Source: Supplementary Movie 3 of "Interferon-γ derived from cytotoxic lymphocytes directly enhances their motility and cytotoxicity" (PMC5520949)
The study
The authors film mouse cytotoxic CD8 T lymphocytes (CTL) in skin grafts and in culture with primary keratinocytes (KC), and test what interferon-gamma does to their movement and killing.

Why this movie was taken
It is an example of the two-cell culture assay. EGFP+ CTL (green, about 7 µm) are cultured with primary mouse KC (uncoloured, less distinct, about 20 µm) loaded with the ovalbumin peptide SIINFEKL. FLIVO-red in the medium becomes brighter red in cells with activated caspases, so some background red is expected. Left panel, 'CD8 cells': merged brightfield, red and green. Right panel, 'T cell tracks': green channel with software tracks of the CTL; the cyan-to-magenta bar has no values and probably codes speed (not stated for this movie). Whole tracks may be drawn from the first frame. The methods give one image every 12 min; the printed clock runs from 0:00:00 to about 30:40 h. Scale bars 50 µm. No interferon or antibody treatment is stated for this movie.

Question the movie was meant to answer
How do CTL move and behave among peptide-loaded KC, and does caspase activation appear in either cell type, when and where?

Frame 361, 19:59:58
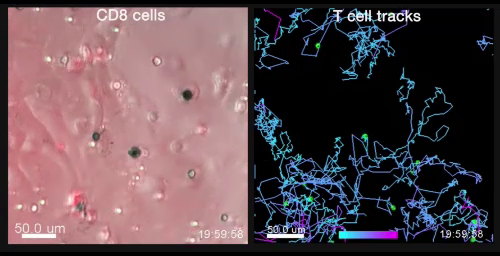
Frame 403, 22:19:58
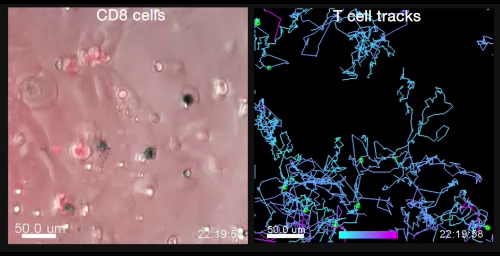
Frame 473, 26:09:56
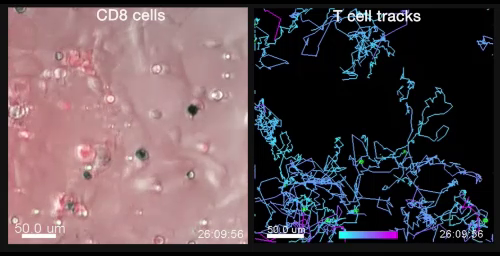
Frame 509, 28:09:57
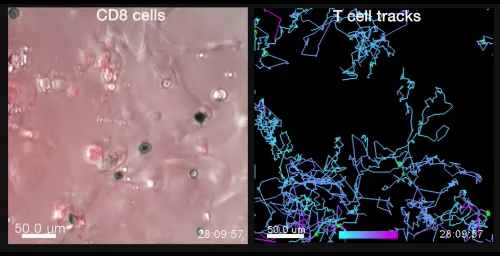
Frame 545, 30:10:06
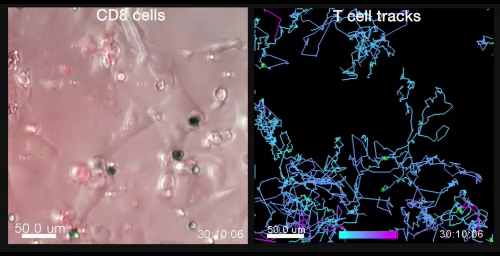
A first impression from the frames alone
Loss of one KC snaps neighbouring bodies and attached CTL apart within one image step. Dark bodies or clumps separate suddenly when a KC region collapses: about 75 to 100 µm at 19:10, 40 to 80 µm at 27:10 and 42 to 100 µm at 30:10. At 30:10 a CTL is carried along with its dark body. The KC layer therefore seems to bear tension, and one death shifts targets and CTL tens of micrometres without any crawling. This could break other contacts, load surviving KC and add false speed to CTL tracks. The movement is seen; actomyosin tension as its source is inference.

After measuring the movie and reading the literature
Torn skin-cell layer recoils, dragging a killer cell
In one dish of skin cells under attack by killer T cells, objects on either side of a newly opened gap sprang tens of micrometres apart between two images, in two clear cases and one less certain one, once carrying one attached T cell; whether a cell's death caused this was not shown.

What would prove the cause is missing: no movie without T cells or without peptide, no inhibitor and no fast imaging is available. The two other movies show intravital T cells only. The claims below concern one field of one culture.

By the second half of this movie the keratinocytes have drawn out into strands linking clumps and dark, rounded bodies. The first reader saw such objects jump apart, and the pixels agree: opposite recoil is measured in two of three listed events and seen by eye in the third. In the clearest, two bodies 42 um apart are 102 um apart one image later. They moved 34 and 32 um in opposite directions, against a usual step of 2.5 um. The field shifted by less than half a pixel and surrounding landmarks stayed still, which excludes a stage jump. A gap replaced the bridge, and rounded, blebbing remnants appeared.

The first event has two phases: a body is pulled 20 um toward a bright cell mass, then two bodies spring apart from 71 to 100 um. The 27:10 event looks largest, but it rests on an inferred identity and does not stand out in the flow measurement. At about 21:30 a cell rounds up and one body shifts 19 um, without a tear.

Recoil from a new gap is what a layer under tension should do when a link fails. Before the last jump, the small body had been stretched away from another clump for hours and then fell back toward it. Tension is well supported but inferred; its actomyosin source was not tested.

Death as the general trigger is not supported. The caspase dye appears in two of four events: with the pull and tear in the first, and three images after rounding at 21:30. In the other two it stays absent, although only half an hour remained after the last one and the 27:10 remnant partly left view.

One T cell moved about 37 um with its body, beyond the 99th percentile (27 um) of ordinary T-cell steps. Whether this entered the speed data is unproven, because the drawn tracks show no continuous line across the jump; one such step would hardly change a mean.

Recoil is absent from the source text, Figures 3-6 and supplements examined; Figure 7 was not opened. Keyword reading of the group's 2014 paper found none. Recoil of tense tissue is a known principle (abstract). This is a small, new example of it, worth a follow-up rather than a finding.

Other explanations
1) Stage, medium or registration shift: excluded for the events, since vectors are opposite with field drift of about 0.7 px or less. About 1%.
2) Spliced or skipped images: unlikely; the clock advances regularly and unrelated structures are continuous. About 2%.
3) Live KC retraction or a torn process without death: fits event 3 and perhaps event 2, with no FLIVO seen; it still implies tension. About 50% for event 3; late FLIVO would fall after the movie.
4) The CTL crawled independently: same step, direction and nearly the same distance as its body, but about 5 um more, so a small share may be its own movement. About 5% for the whole jump.
5) Loose debris swept by flow: bodies keep their places for hours and neighbouring debris is still. About 4%.
6) Misidentified object: about 20% for event 2's grey body; unlikely for event 3.

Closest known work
Nearest opened: PMC4011687 (opened by keyword only), the same group's time-lapse of CTL with primary mouse skin cells. Same assay type; no match for retract, detach, contract, pulled, drag, rounded, shrink, monolayer, blebb or drift. PMC5520949 (opened, source): CTL speed and KC death only. Abstract openings only, not opened: PMC7810754 (apoptotic extrusion and actomyosin forces in neighbours; closure rather than outward recoil, no CTL); PMC10366990 (laser cut of tense tissue causes recoil, Drosophila); PMC9577410 (actomyosin and desmosomes in epithelial sheets). Left as new: spontaneous recoil in a CTL-attacked KC layer, 2 measured events, with 1 CTL carried. Six searches of titles and abstracts cannot show it is unreported.

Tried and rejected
Field drift as cause: rejected. Flow fraction over 10 um: event 1's second step 18.3% exceeds all 92 sampled steps and event 3 (14.6%) ranks third, but early drifting steps reach 15-16% and event 2 (6.0%) is ordinary, so it is not specific alone. FLIVO as a general trigger: 2 of 4 events, with the 21:30 cell as positive control. Drawn track across the CTL jump: no continuous line. A first red-signal script failed and was corrected. Not examined: 14.0 and 11.3 um steps at 456->459 and 333->336.

